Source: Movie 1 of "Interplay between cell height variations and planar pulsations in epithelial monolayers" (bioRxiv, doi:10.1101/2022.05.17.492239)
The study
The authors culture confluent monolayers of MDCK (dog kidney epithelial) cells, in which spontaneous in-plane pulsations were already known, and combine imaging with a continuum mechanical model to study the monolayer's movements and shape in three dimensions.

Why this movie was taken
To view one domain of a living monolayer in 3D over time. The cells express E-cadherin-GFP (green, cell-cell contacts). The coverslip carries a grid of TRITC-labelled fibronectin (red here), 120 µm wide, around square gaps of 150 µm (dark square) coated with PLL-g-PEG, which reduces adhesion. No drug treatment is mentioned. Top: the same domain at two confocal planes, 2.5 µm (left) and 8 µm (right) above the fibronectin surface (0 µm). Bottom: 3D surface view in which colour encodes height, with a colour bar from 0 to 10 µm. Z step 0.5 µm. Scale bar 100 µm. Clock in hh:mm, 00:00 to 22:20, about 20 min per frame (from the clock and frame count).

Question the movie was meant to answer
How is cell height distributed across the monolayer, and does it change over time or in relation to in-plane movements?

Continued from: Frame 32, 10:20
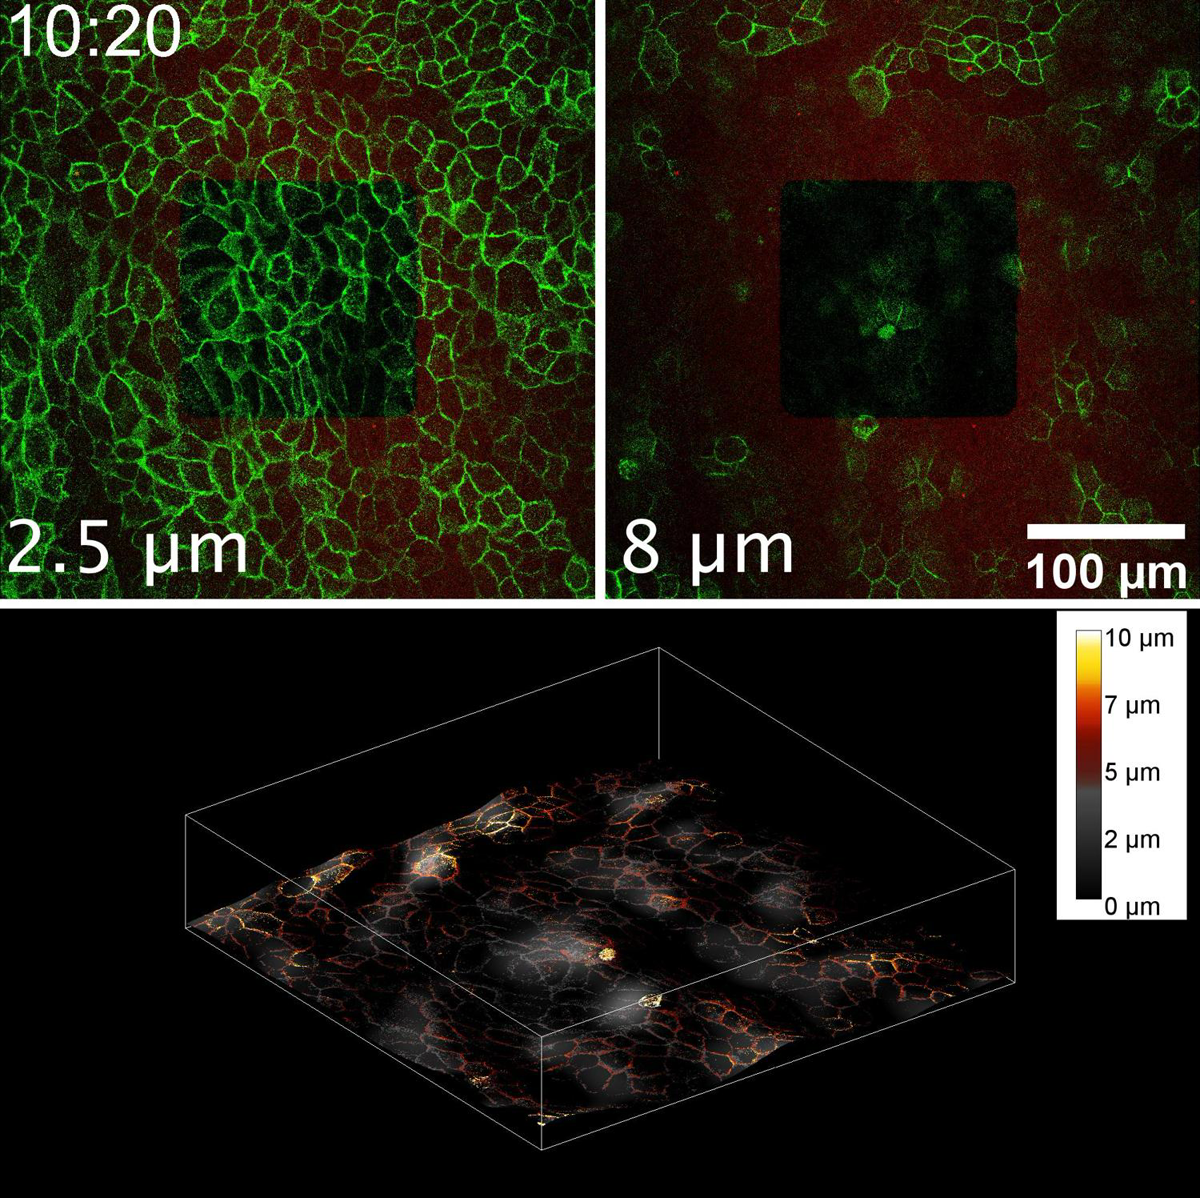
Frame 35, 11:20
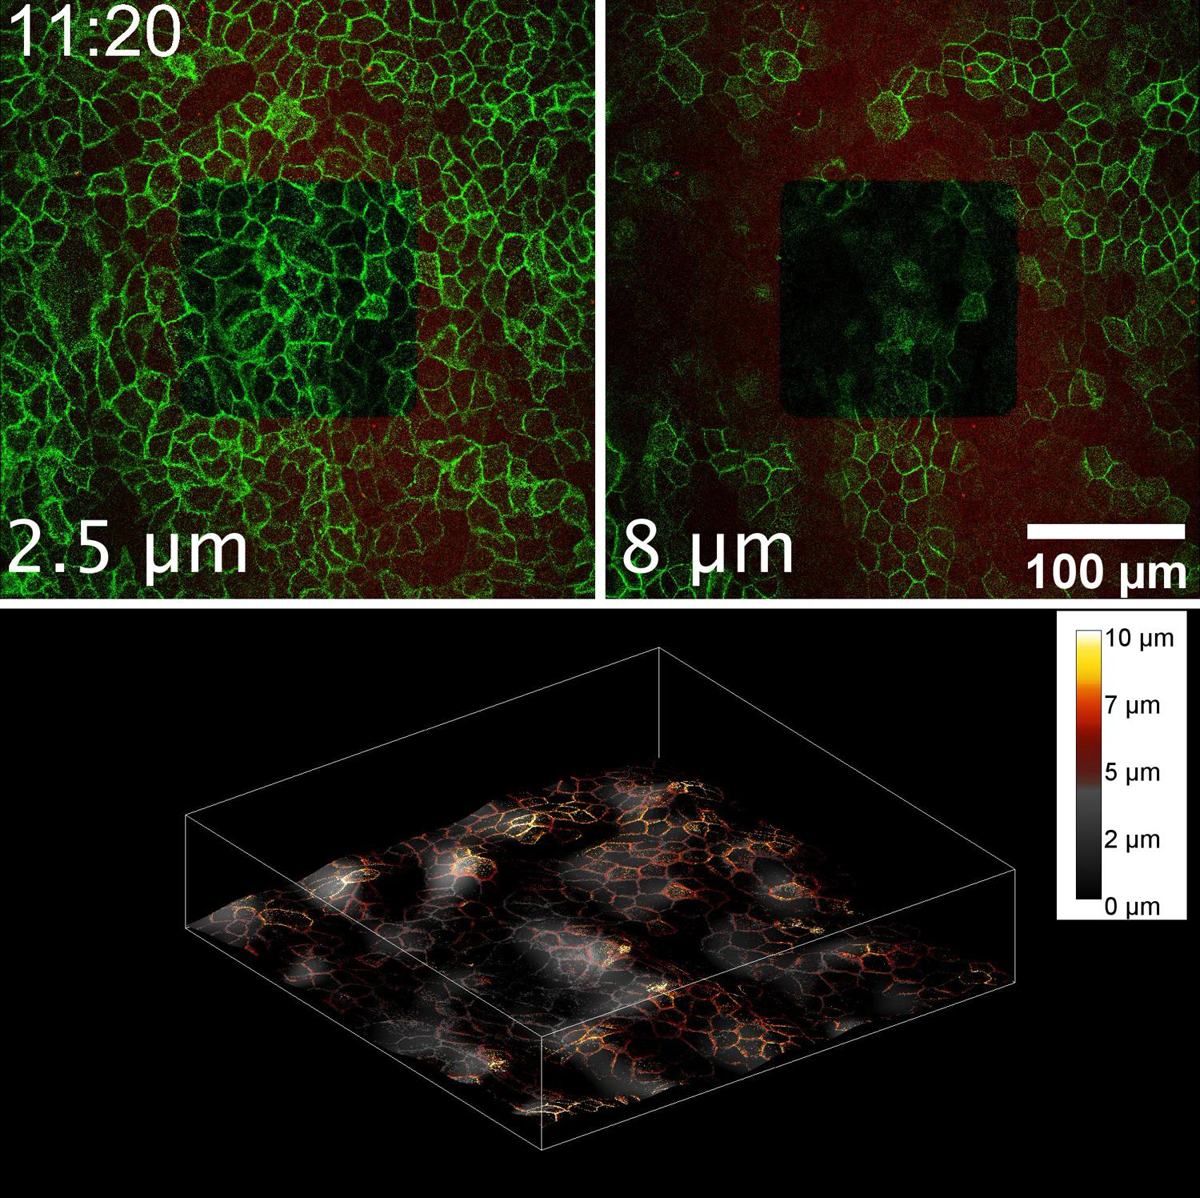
The monolayer is thickening field-wide as it converges, with its interior following only partly. Over this hour the tissue shrinks in the plane by about 12%, the sideways drift slows from about 15 to 8 µm/h, and the contacts reaching 8 µm nearly double. Right of and above the square's right side, cells rise and join into a broad mosaic at 8 µm by 11:20. Two further groups rise on fibronectin, one directly below the square and one toward its lower left. All these regions converge, by 15–20%, whereas tissue along the left side barely converges and stays low, so a focus change alone is unlikely.

In the lower part of the square and just beneath it, the elongated strips have become compact polygons. Release of stretch probably lets these cells shorten and, just below the edge, grow taller, which supports the idea that stretch held them flat. Inside, only a few cells near the right edge reach 8 µm distinctly, although the interior also converges, so equal convergence does not give equal height.

Above the square, contacts are missing at 2.5 µm beside the E-cadherin-rich cell, which continues about 20 µm toward the square; neighbours there are probably stretched very thin. The extruded body dims into fragments, consistent with breakdown.

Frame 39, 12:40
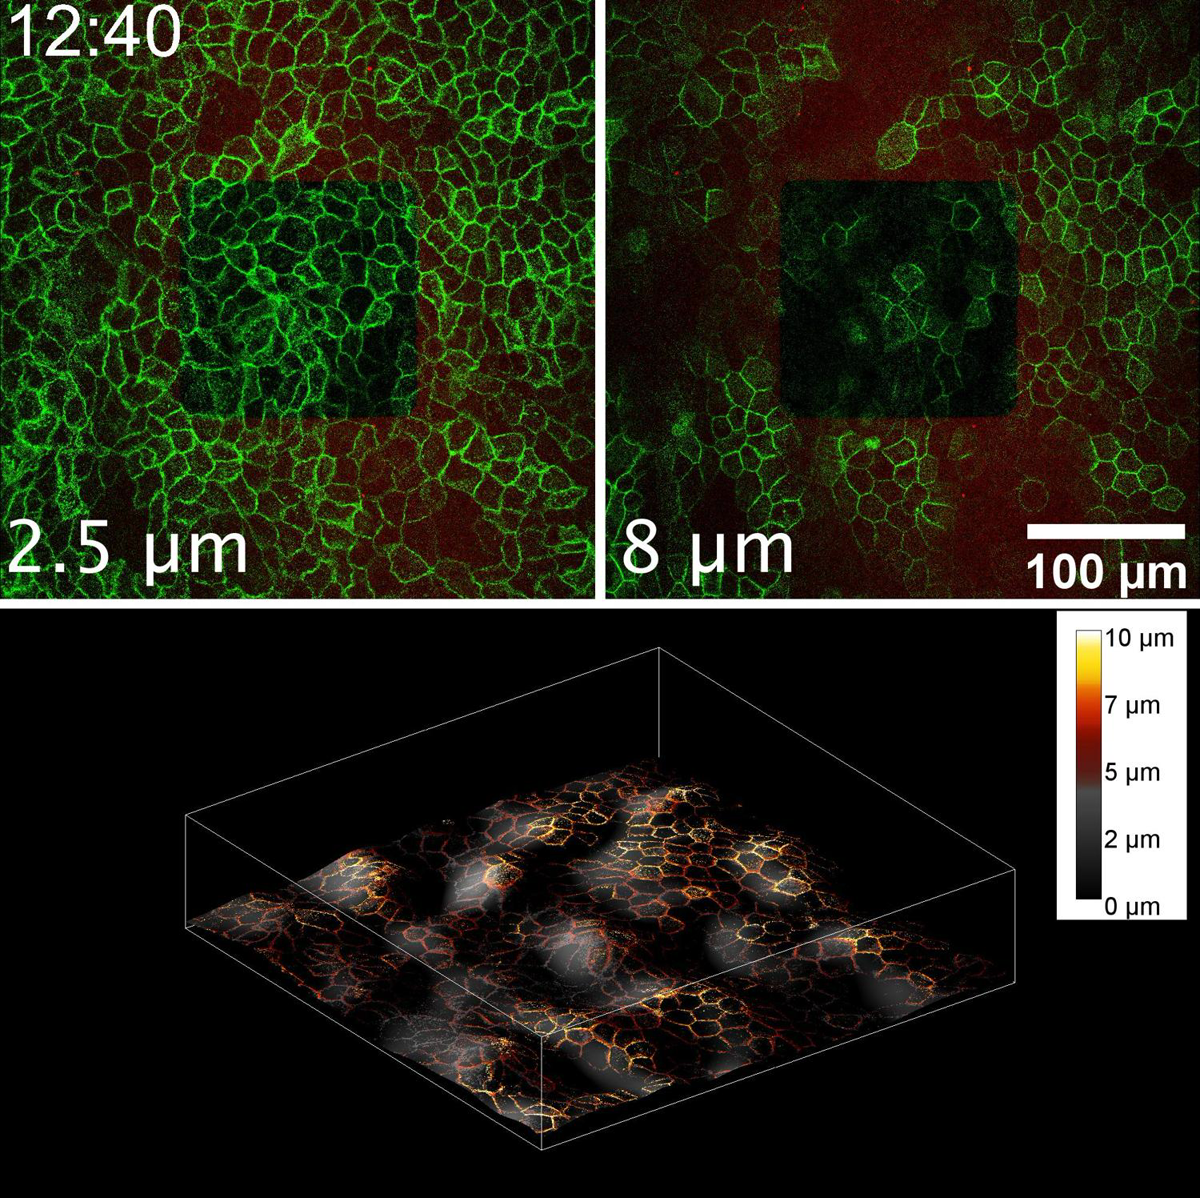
The sheet is coming to rest in a denser, thicker state: drift slows from about 8 to 5 µm/h as its tall territories consolidate rather than turn over. The mosaic that joined at 11:20 now runs almost the full height of the square's right side, reaching about 7–10 µm and extending down toward the lower right corner. Tissue there shrinks by about 15% in area over this interval, so inflow and packing can account for much of the advance, although neighbours may also recruit one another through junctions.

Toward the square's lower left corner, where tissue converges by about a fifth, contacts form a taller, more continuous cluster nearer the square, while the group below becomes a compact mosaic. Inside, a few central polygons reach 8 µm distinctly, so thickening there has resumed weakly with a convergence of about 10%. Slowing as cells pack resembles the jamming that crowding triggers in other epithelia (PMC12918956), though jamming itself is not tested here.

Contacts stay missing above the square and become sparser below and right of it, so thickening and probable thinning occur side by side. Between the thin tissue and the square, the E-cadherin-rich cell moves roughly 15–20 µm further and elongates, suggesting that it is under tension.

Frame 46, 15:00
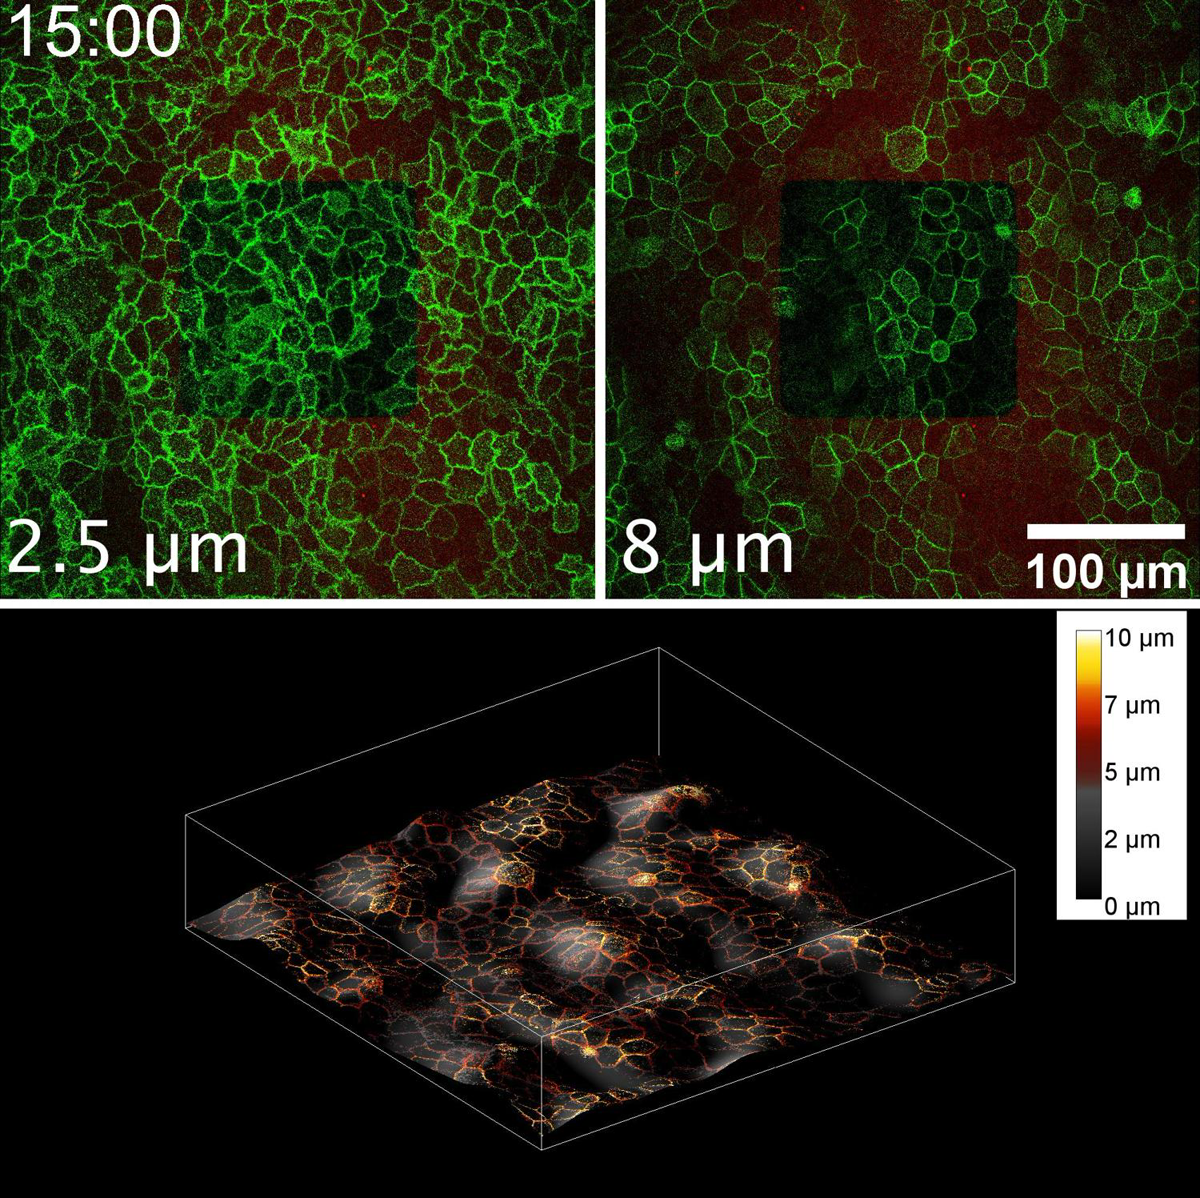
The square's interior now builds the coherent tall group that was missing at 11:20, in a sheet that has almost stopped flowing. Tissue speed falls to about 3 µm/h, a tenth of its peak, and cell density levels off. The central and right-hand cells gain contacts at 8 µm, forming a connected mosaic by 15:00, while the left part stays low. Meanwhile, the compact mosaics below and right of the square loosen into wider, dimmer polygons, and tissue toward the upper right, which expands by about a quarter, loses tall contacts. The interior converges by only about 6% and its cell number barely changes, so packing alone does not explain its rise; local contraction, greater cell volume or a focus shift could add to it. Tall cells also spread across the fibronectin to the upper left.

At 2.5 µm, many junctions have become jagged by 15:00. This could be membrane folding in crowded cells, or a focus shift exposing more basal junctions: 8 µm contacts do jump across the field between single frames here. A uniform shift would not explain the losses on the right.

The E-cadherin-rich cell rounds up and nearly stops, so the tension I inferred at 12:40 was probably temporary. New compact bodies right of the square may be extruding cells, but their fate is unclear.

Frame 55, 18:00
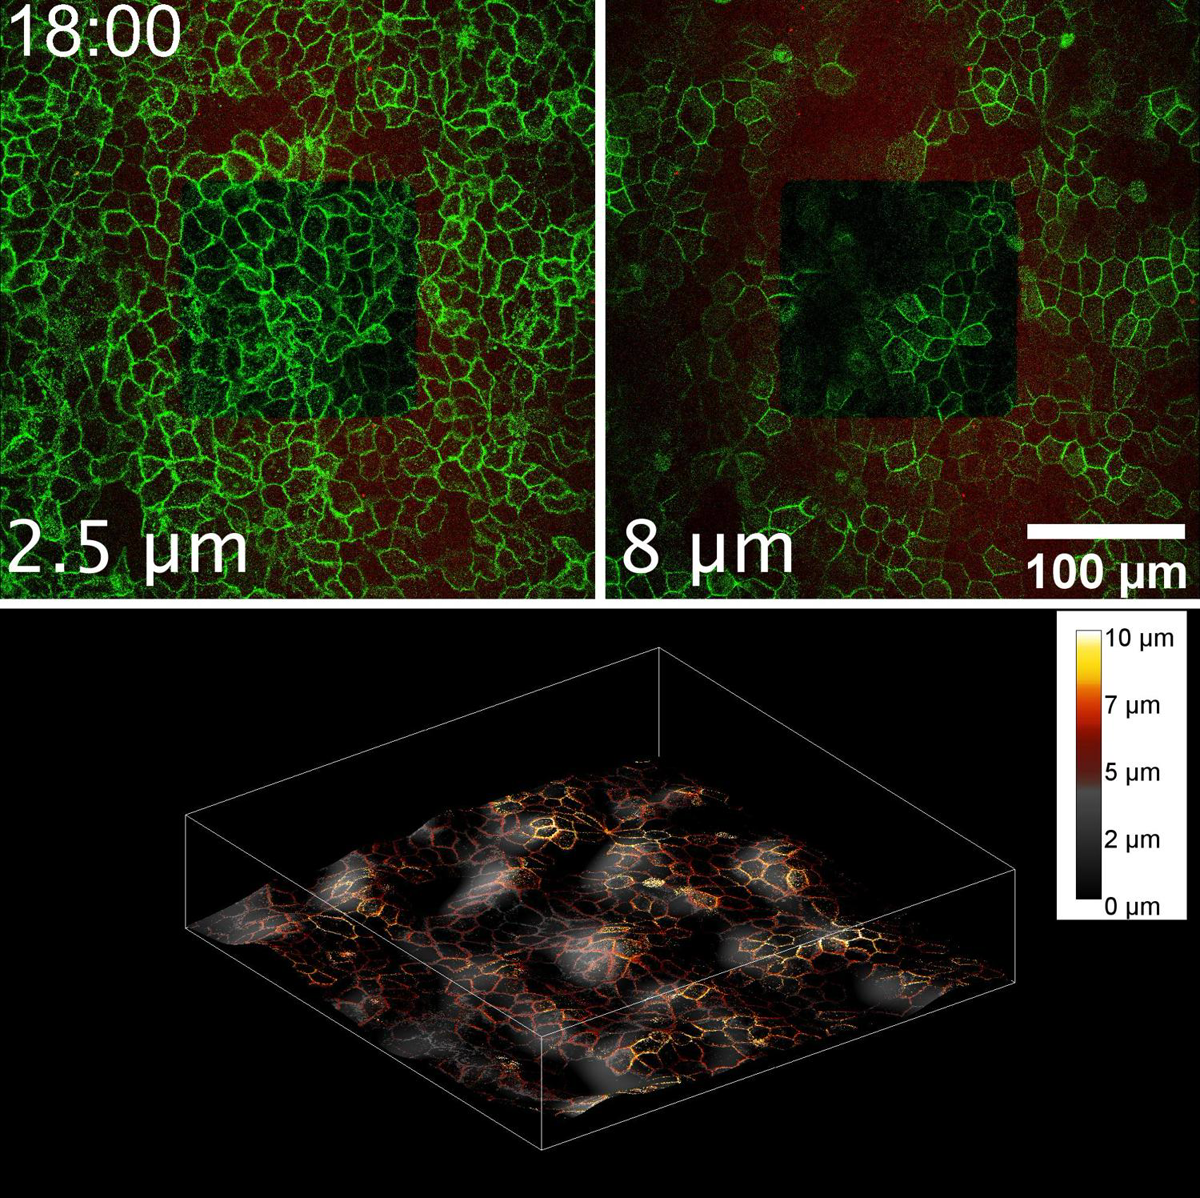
The square's tall group breaks up and re-forms nearer its lower right corner, so height patterns still move with little regard for the adhesion boundary even in a nearly stationary sheet. Central contacts at 8 µm become patchy by about 16:00–16:40, then build again toward that corner, where tissue converges by about 13%. One cell there leads a probable extrusion. Rounded at 15:00, it becomes a point on which neighbours' contacts converge by 15:20, then a solid body at 8 µm until about 17:20. By 17:40–18:00 the body is no longer distinct and wedge-shaped cells meet in a rosette at its place, so neighbours have probably closed the site. Contacts in this corner remain dim at 2.5 µm, suggesting apically concentrated E-cadherin or a sheet lifted off the weak substrate.

On fibronectin, the mosaic right of the square re-thickens as it converges, while tissue above spreads by about a tenth and loses tall contacts, as does tissue to the upper left; the E-cadherin-rich cell also dims. The tissue below rises until about 17:00, then partly subsides.

Junctions at 2.5 µm smooth across the field, consistent with relaxed folding, but also with a focus shift. The opposing regional changes need more than a uniform shift.

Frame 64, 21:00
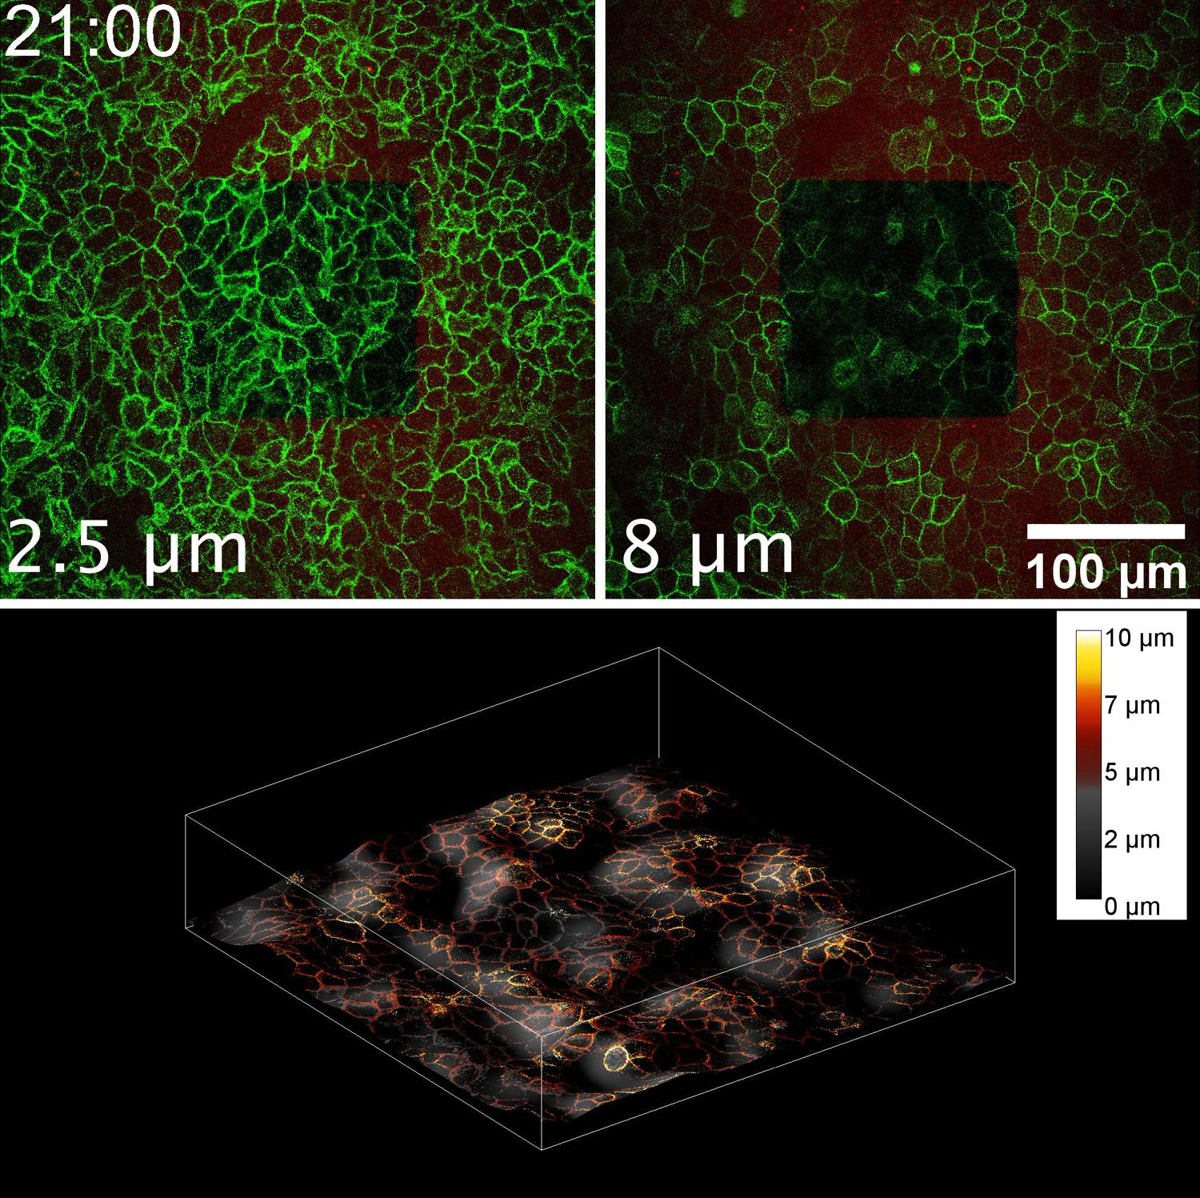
The height pattern turns over again: the square's central tall group flattens while tissue on fibronectin to its right stays thick. The rosette is first renewed around a second probable extrusion: about 15–20 µm from the first site, wedge-shaped cells meet at a dense apex by 18:40, and a solid body stands there at 19:40–20:20. The rosette loses its 8 µm contacts progressively from about 19:00 as that quarter of the square spreads by about 8%, leaving tall cells mainly near the right edge, where they border a mosaic of small polygons. Interior cells at 2.5 µm become elongated and irregular, so neighbours have probably pulled the group apart as tension rebalanced.

At the square's lower left corner, a faster event comes and goes: a few cells become drawn together and E-cadherin-dense, reach 8 µm by 19:00–19:20, then lose that density by about 20:20, while their neighbours on fibronectin stay tall. Local actomyosin contraction followed by relaxation fits, though crowding or extrusion could contribute. New radial arrangements left of the square and beyond its lower right corner suggest further constriction or extrusion sites.

Just below the square, one cell forms a smooth ring reaching about 10 µm at 21:00. It has probably rounded for mitosis, as the cell that divided around 08:00 did. Not every peak, then, need reflect collective thickening.

